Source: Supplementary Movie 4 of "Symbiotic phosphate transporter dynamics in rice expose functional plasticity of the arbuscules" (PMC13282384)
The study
The authors image living rice roots colonised by the arbuscular mycorrhizal fungus Rhizophagus irregularis. They follow arbuscules, the transient branched structures the fungus forms inside root cortical cells, and ask when and where the plant phosphate transporter PT11 is present.

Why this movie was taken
It is one of several time-lapses following individual arbuscules, to check snapshot images of PT11. The rice line co-expresses pSCAMP:eGFP-SCAMP and pPT11:PT11-mRFP1. Green is eGFP-SCAMP, a marker of the plant-derived membrane around the arbuscule (peri-arbuscular membrane), also found in the plasma membrane. Magenta is PT11-mRFP1, plus autofluorescence. mRFP1 tolerates lower pH than eGFP. The fungus itself carries no fluorescent label. The intact plant grew in an AMSlide chamber and was imaged by confocal microscopy every 2 h over 28 h, with the clock printed in each frame; the file has 45 frames, so time points may be repeated. Single panel. Scale bar 20 µm.

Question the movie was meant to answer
How do the distributions of eGFP-SCAMP and PT11-mRFP1 in colonised root cells change over time, and how do they relate to the state of each arbuscule?

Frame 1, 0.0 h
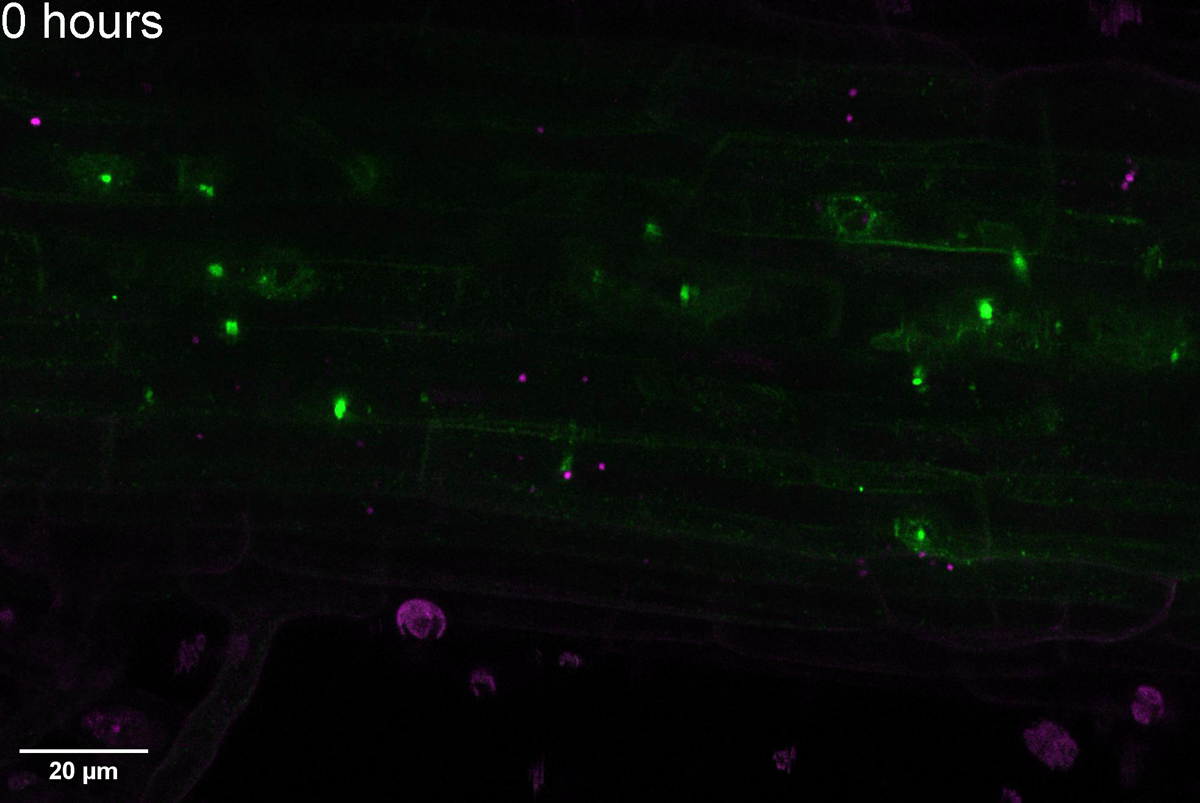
This rice root is hosting *Rhizophagus irregularis*, which grows between cortical cells, then enters some of them and branches into arbuscules. The fungus crosses the cell wall, but the host plasma membrane is never breached: it continues around each branch as new peri-arbuscular membrane, built by directed secretion (PMC7145992). In other work, PT11 in this membrane takes up phosphate released by the fungus (PMC13655796), and the plant supplies carbon in return. Arbuscules last only days before collapsing (PMC13237562), so the film asks when PT11 joins and leaves the membrane relative to SCAMP, a marker of secretory and plasma membranes.

At the start, the cortex looks to be at an early stage of colonisation. SCAMP faintly outlines the long cortical cells and gathers in compact bright foci, probably where the plant is focusing membrane delivery around hyphae that are entering or about to enter; the unlabelled fungus cannot confirm this. Some foci sit within a haze of puncta, and a few cells have ring-like SCAMP signal, possibly endomembranes around a nucleus. One cell has an irregular, finger-edged SCAMP patch, perhaps membrane around a first hyphal trunk or branches.

No arbuscule-shaped PT11-mRFP1 is evident. The scattered dots and the round bodies outside the root are more likely autofluorescence, so SCAMP-rich membrane appears to be present before detectable PT11.

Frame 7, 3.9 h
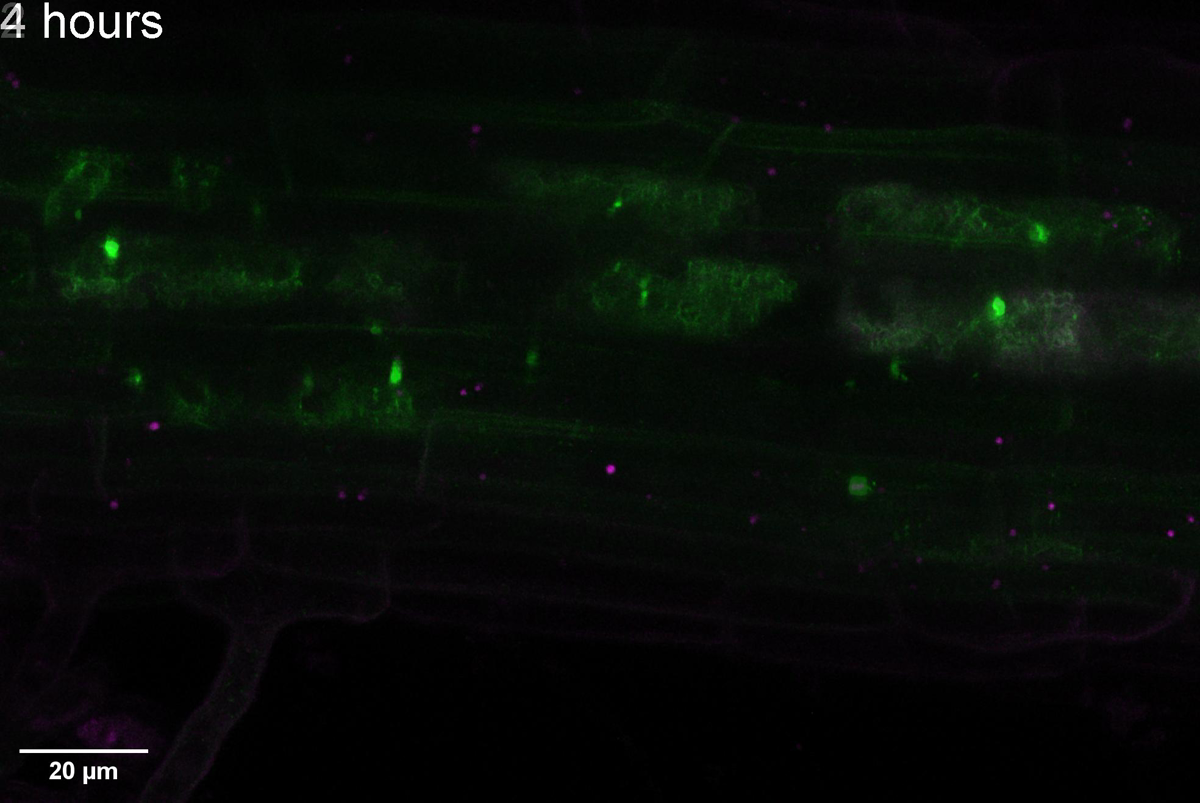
Several cortical cells are building arbuscules, and most of the larger ones have begun to add PT11. From compact foci and faint haze, SCAMP spreads into finely textured, lobed patches along the cells within 4 h, as expected if the host is rapidly secreting membrane around branching hyphae. The epidermal walls and root hair stay nearly as crisp as at the start, and patches fill successively within the same cells, so most of this is probably real growth rather than refocusing. Bright foci persist beside or within several patches, which fits entry or trunk sites.

PT11 appears after SCAMP. The cell with the finger-edged patch at the start, probably the most advanced, gains overlapping PT11 signal by 2 h and more by 4 h; the cell above it has a SCAMP network by 2 h and clear but weaker PT11 by 4 h. The left arbuscule and the two in the middle follow with a first faint PT11 haze at 4 h, under a much stronger SCAMP signal. The upper-left, lower-left and lower-right patches remain SCAMP only. The bright focus in the PT11-positive cell stays mostly SCAMP, consistent with PT11 targeting to fine branches in other work (PMC13655796). mRFP1 maturation may lengthen the apparent delay.

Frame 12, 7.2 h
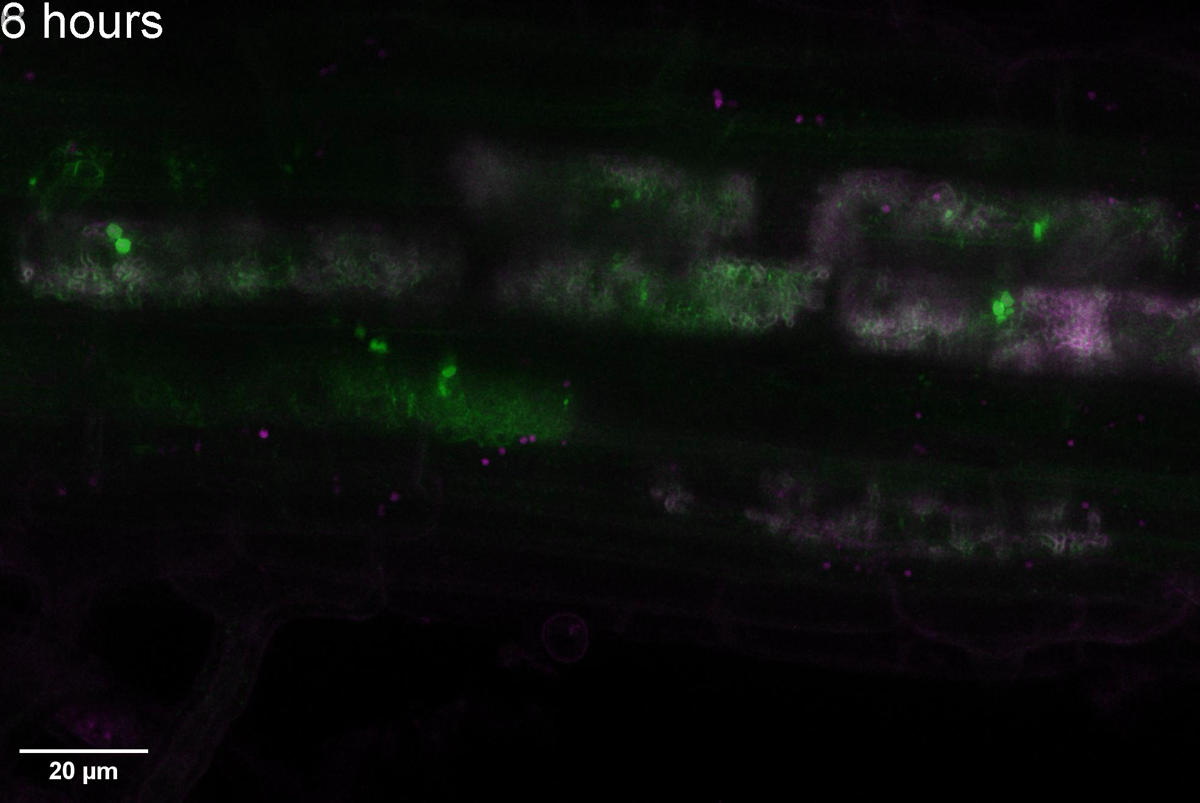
Most of the arbusculated cells are now loading PT11 quickly (clock 4 to 6 h). The left and middle cells, where PT11 was only a faint haze at 4 h, now show it plainly overlapping SCAMP, as expected if each host cell delivers the transporter to membrane already laid around fine branches. Timing differs between cells: the right-hand leader has become PT11-rich beside its bright focus, one middle cell is still SCAMP-rich over part of its arbuscule, and the lower-left cell is spreading a hazy SCAMP patch with no detectable PT11. Each cell therefore seems to run its own program, with SCAMP first. The foci stay PT11-poor and keep their places beside the arbuscules; this frame mixes two scans, so the doubled focus in the left cell is one body seen twice.

A lower-right cell with only faint SCAMP at 4 h, which held a bright SCAMP body and a ring at the start, now shows lobed signal from both markers. Rapid branching is the likelier explanation: the epidermal walls beside it are as sharp as before, although a small focus change cannot be excluded.

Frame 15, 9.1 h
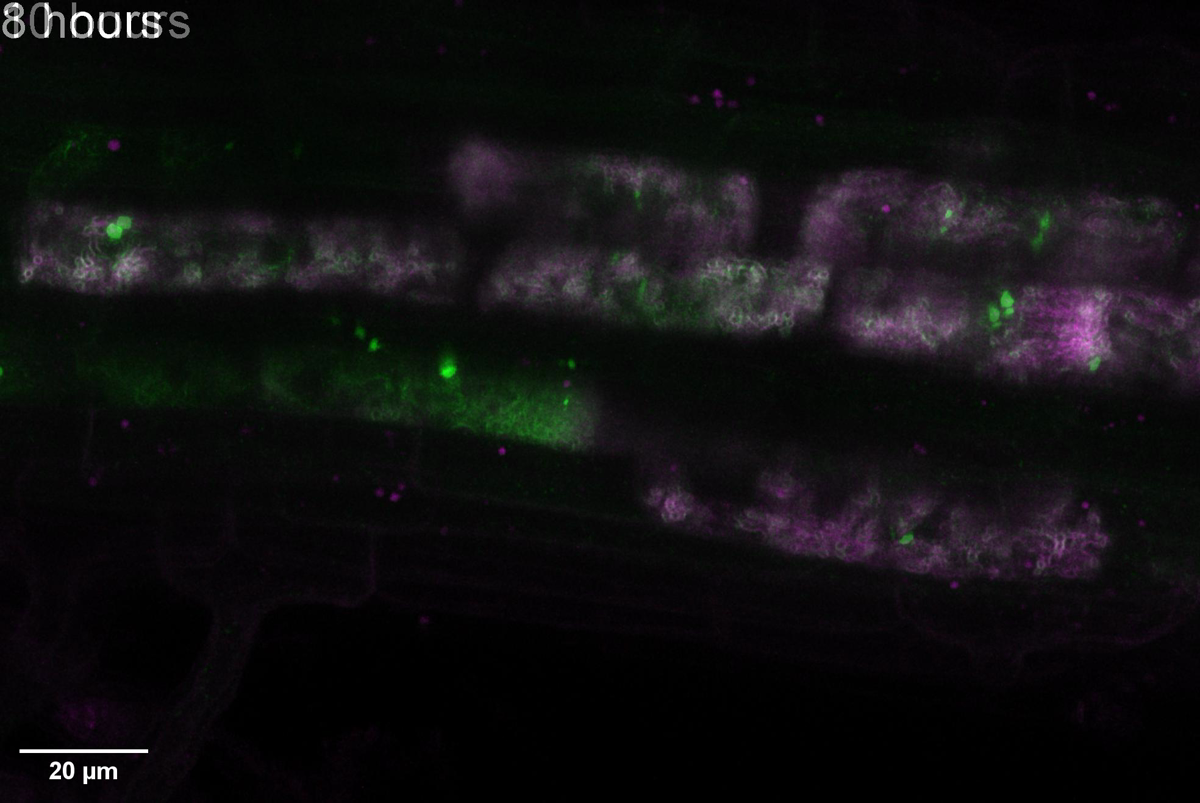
The host cells are rapidly enriching their peri-arbuscular membrane in PT11, most steeply between the 6 h and 8 h scans and more slowly by 10 h. PT11 signal in the left and middle arbuscules more than doubles by 8 h. In the middle cell that lagged, much of the SCAMP-rich haze gives way to small rings carrying both markers, though a SCAMP-rich zone remains at its centre. The rings are probably membrane sleeves around unlabelled fine branches, cut across. The lower-right arbuscule becomes fuller and more PT11-rich. Continued delivery and mRFP1 maturation could both contribute, and a small focus change could add to the filling.

The lower-left cell extends its SCAMP signal along its length and shows a first faint hint of PT11 at its leading end, again SCAMP first. The upper-left SCAMP patch never gained PT11 and is fading, so its infection may have stalled, or it has left the focal plane.

The compact foci seem to be of two kinds. Those inside the left, leader and lower-left cells hold their place beside the arbuscule, which still allows entry or trunk sites; others, in the dark file between arbuscules, shift within hours and fit mobile SCAMP-rich endomembrane bodies. Paired foci may be one body seen twice, because this frame blends two scans.

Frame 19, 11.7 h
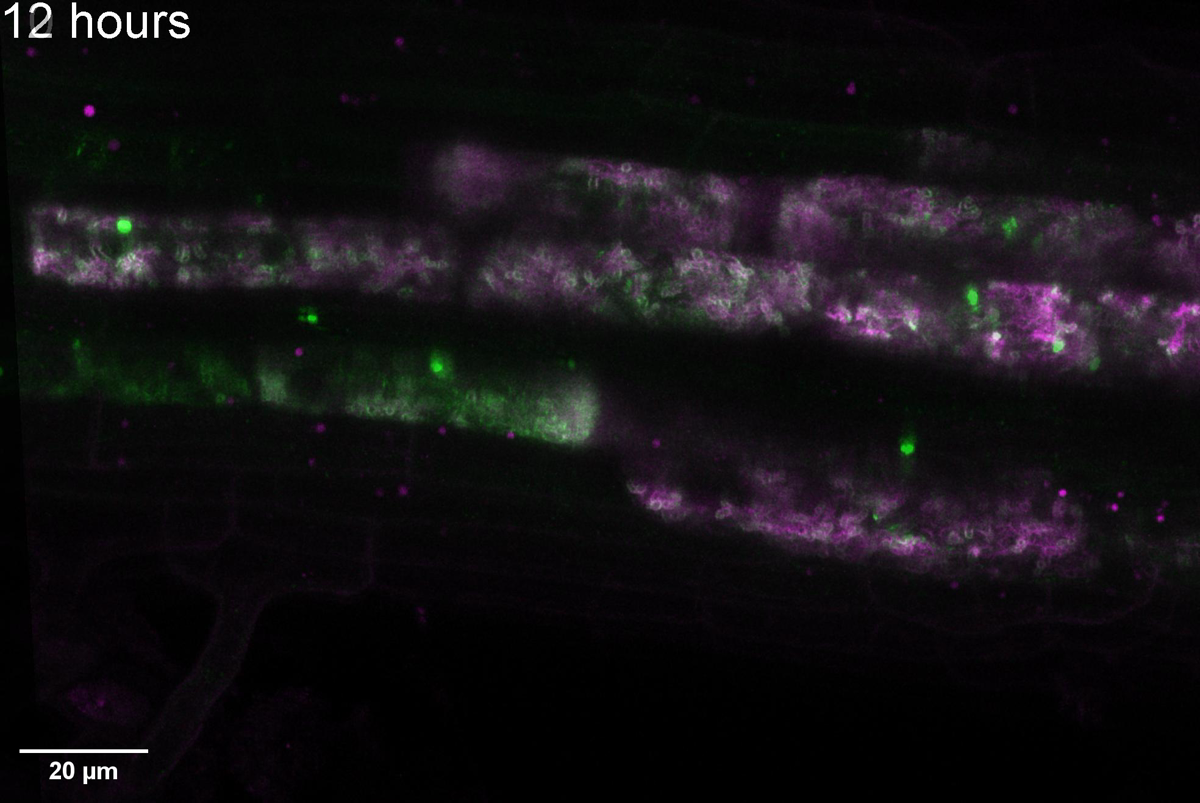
The late lower-left cell is now loading PT11 into membrane it had already built. Between the 10 h and 12 h scans, its SCAMP haze resolves into small rings, and both markers overlap strongly at its far end and more weakly along its length. The signal changes abruptly at what looks like a cross-wall, and SCAMP beyond it still lacks clear PT11. The patch I treated as one spreading cell is therefore probably two neighbours, each on its own schedule.

The oldest arbuscules are probably starting to collapse. In the right-hand leader and the cell beyond it, the fine network of 10 h has drawn into bright, coarse, PT11-rich clumps by 12 h, and a dark gap has opened between the two. Branches losing volume and bunching their membrane would do this; acidification dimming eGFP is less likely, because SCAMP brightens there too. The left, middle and lower-right arbuscules keep fine rings in the same scan, which argues against defocus.

The SCAMP bodies in the left, leader and lower-left cells stay where they were. In the lower-right arbuscule one body dims as another brightens above it, where a faint spot already stood at 10 h; passage through the focal plane or movement would both explain that.

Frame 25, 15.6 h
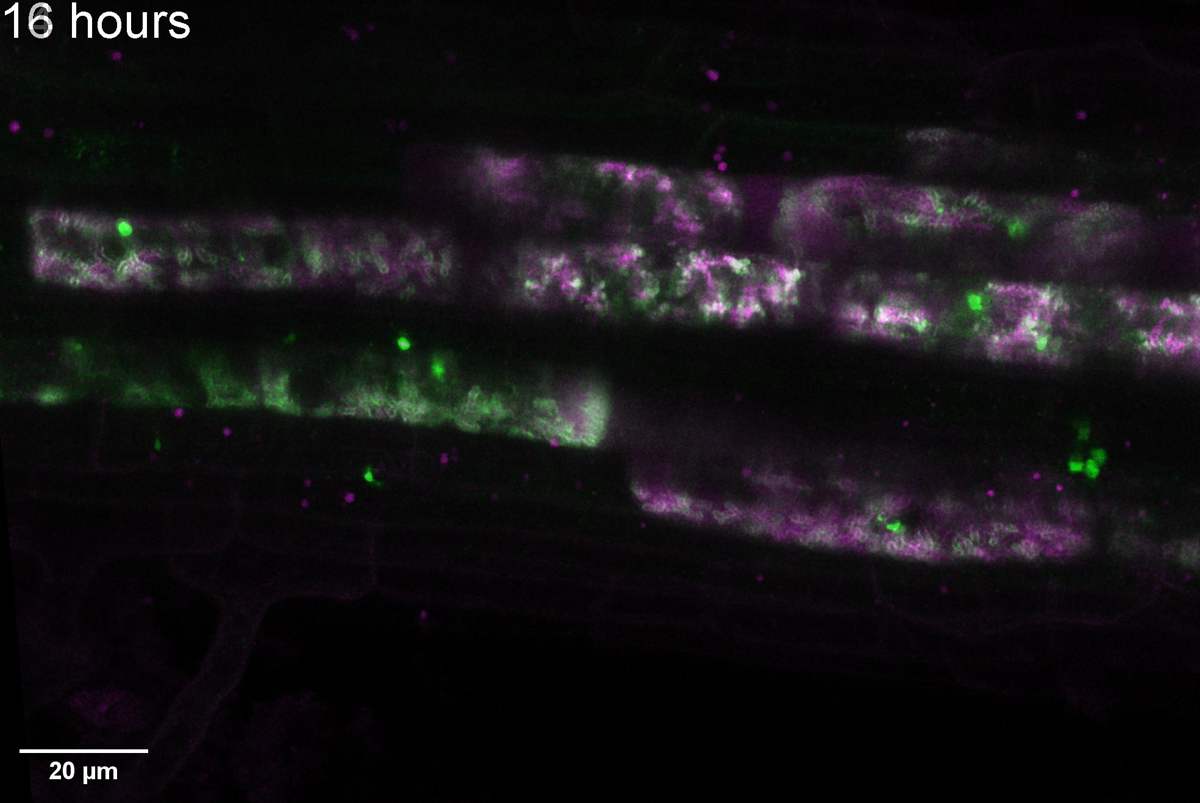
The middle cell's arbuscule now appears to begin collapsing, between the 14 h and 16 h scans, following the right-hand leader. Until 14 h its peri-arbuscular membrane forms fine rings around branches; by 16 h it has drawn into bright, coarse clumps with dark gaps, and the signal has withdrawn from the cell's left end. Its left neighbour keeps fine rings, so defocus is an unlikely cause. The fungal branches are probably losing volume and host membrane is bunching around them. The cell above coarsens similarly by 14 h, and smooth mRFP1 without matching SCAMP has risen in the space at its right. PT11 and SCAMP stay together in many clumps, so PT11 is not removed before the shape changes, and strong acid quenching of eGFP is not evident there. The leader is a step ahead: its PT11 begins to fall by 16 h while its SCAMP rises.

The left and lower-right arbuscules stay finely textured. The lower-left pair is still building: SCAMP fills in along both cells, PT11 remains clearest at the far end of the right one, and the left one now gains its first clear PT11.

SCAMP bodies outside the arbuscules keep moving, and four or so now cluster above the lower-right arbuscule, while those inside arbusculated cells stay put.

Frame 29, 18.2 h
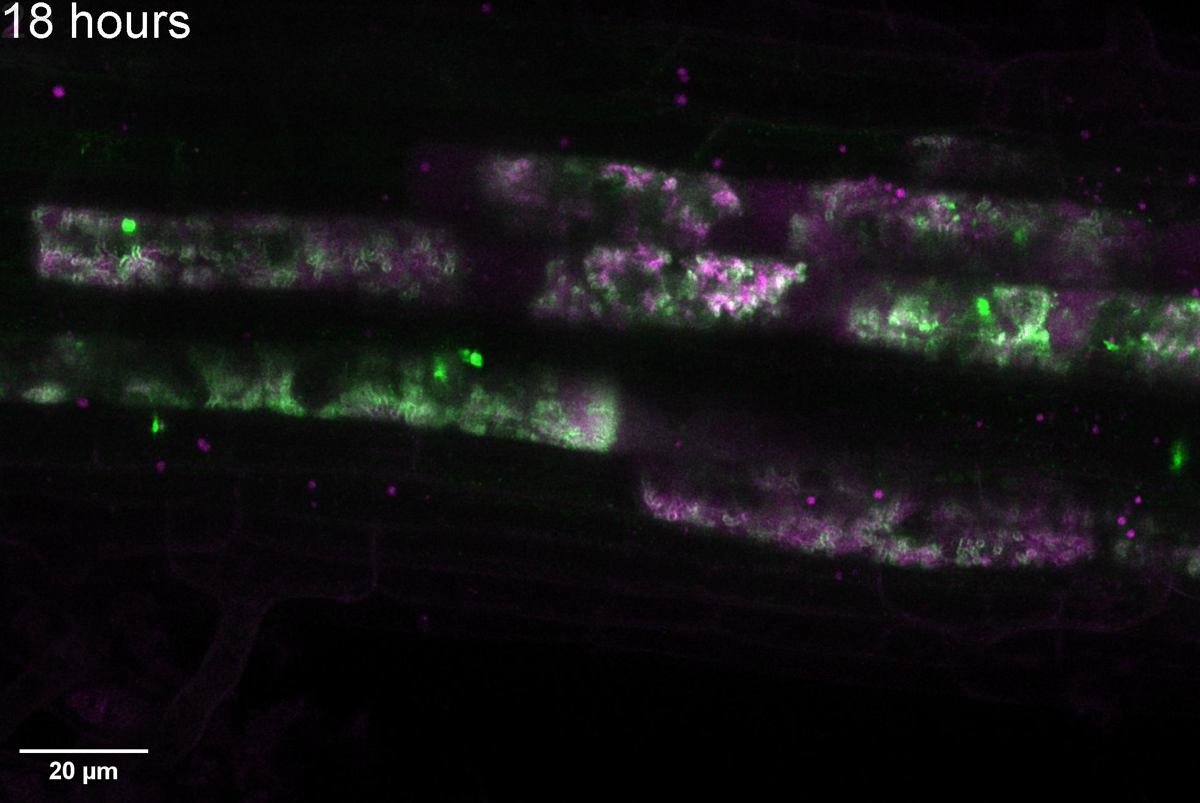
Two stages of arbuscule collapse are now visible side by side. In the middle cell, the arbuscule that clumped at 16 h contracts further: its left portion dims and shrinks inward, while its right portion compacts into a dense mass that keeps both PT11 and SCAMP. The fungal branches are probably still losing volume as host membrane bunches around them.

The right-hand leader and the cell beyond it, which clumped about 6 h ago, continue to lose PT11 while SCAMP rises, and by 18 h SCAMP clearly exceeds PT11 there, marking clumps and an angular outline. The loss runs over the last two scans. Neighbours in the same scan keep PT11, so general mRFP1 bleaching is unlikely, though a local focus change could contribute. Diffuse mRFP1 signal now also lies in the straight-edged space beside the leader's clumps, as it already did beside the upper-middle arbuscule; my guess is that PT11 is being sent to the acidic vacuole, where eGFP would be quenched.

The left and lower-right arbuscules remain finely ringed. In the lower-left pair, the right cell stays SCAMP-rich with PT11 concentrated at the same end, while its left neighbour is still gaining PT11. The SCAMP cluster above the lower-right arbuscule has gone, leaving one body further along.

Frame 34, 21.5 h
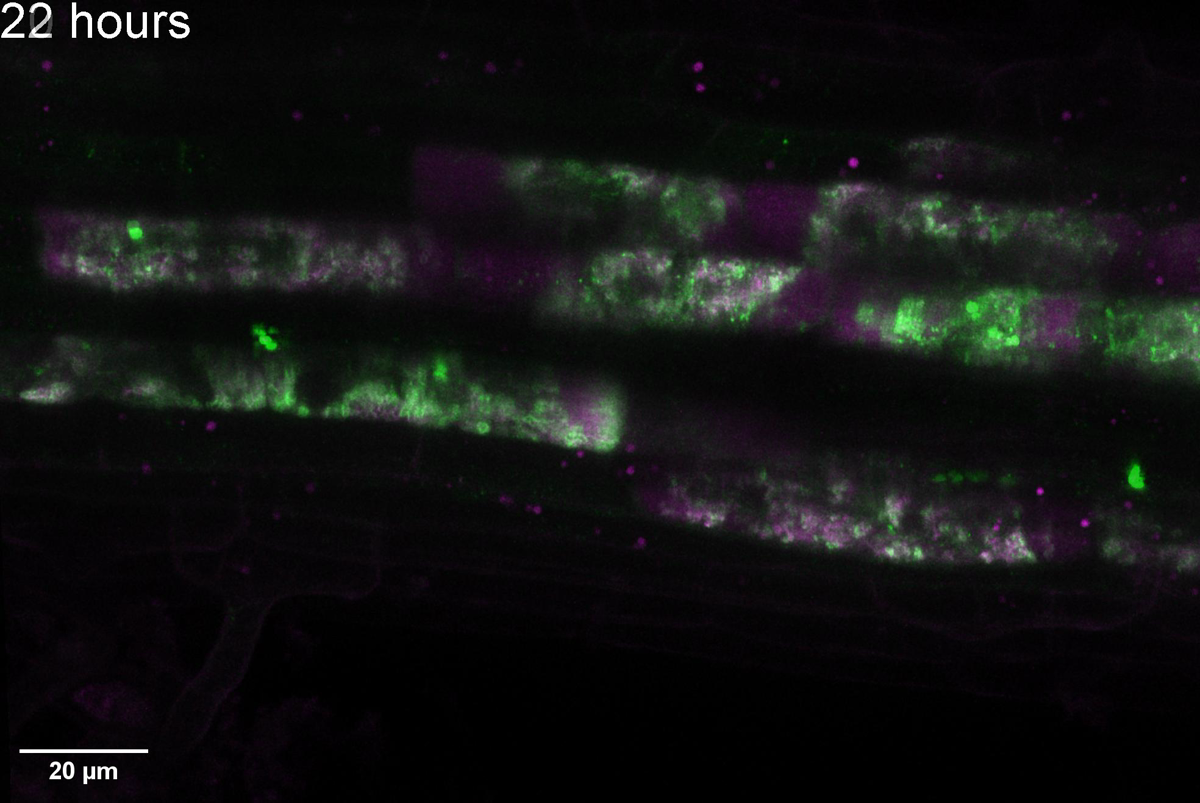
Collapse is now spreading to the arbuscules that were still finely ringed, while older ones lose PT11 from their membrane and keep SCAMP. The left arbuscule coarsens by 20 h and by 22 h has drawn back from both ends of its cell. The lower-right one clumps too, retreating from its right end by 20 h and from its left end by 22 h.

In the middle cell, the dense PT11-rich mass shifts toward SCAMP by 22 h, about 6 h after its collapse became visible; the cell above and the upper-right arbuscule shift similarly. PT11 therefore seems to leave after the shape change begins, with SCAMP retained or resupplied.

Smooth mRFP1 signal, earlier limited to a few spaces, now fills straight-edged spaces at the ends of several of these cells, strengthening my guess that PT11-mRFP1, or its cleaved mRFP1, enters the acidic vacuole. Simple bleaching would not raise signal there, although autofluorescence could contribute.

The lower-left pair has not clumped. Its right cell barely changes, staying SCAMP-rich with PT11 mainly at the same end, but its left neighbour is still accumulating PT11, so delivery and removal go on at once in cells of the same root.

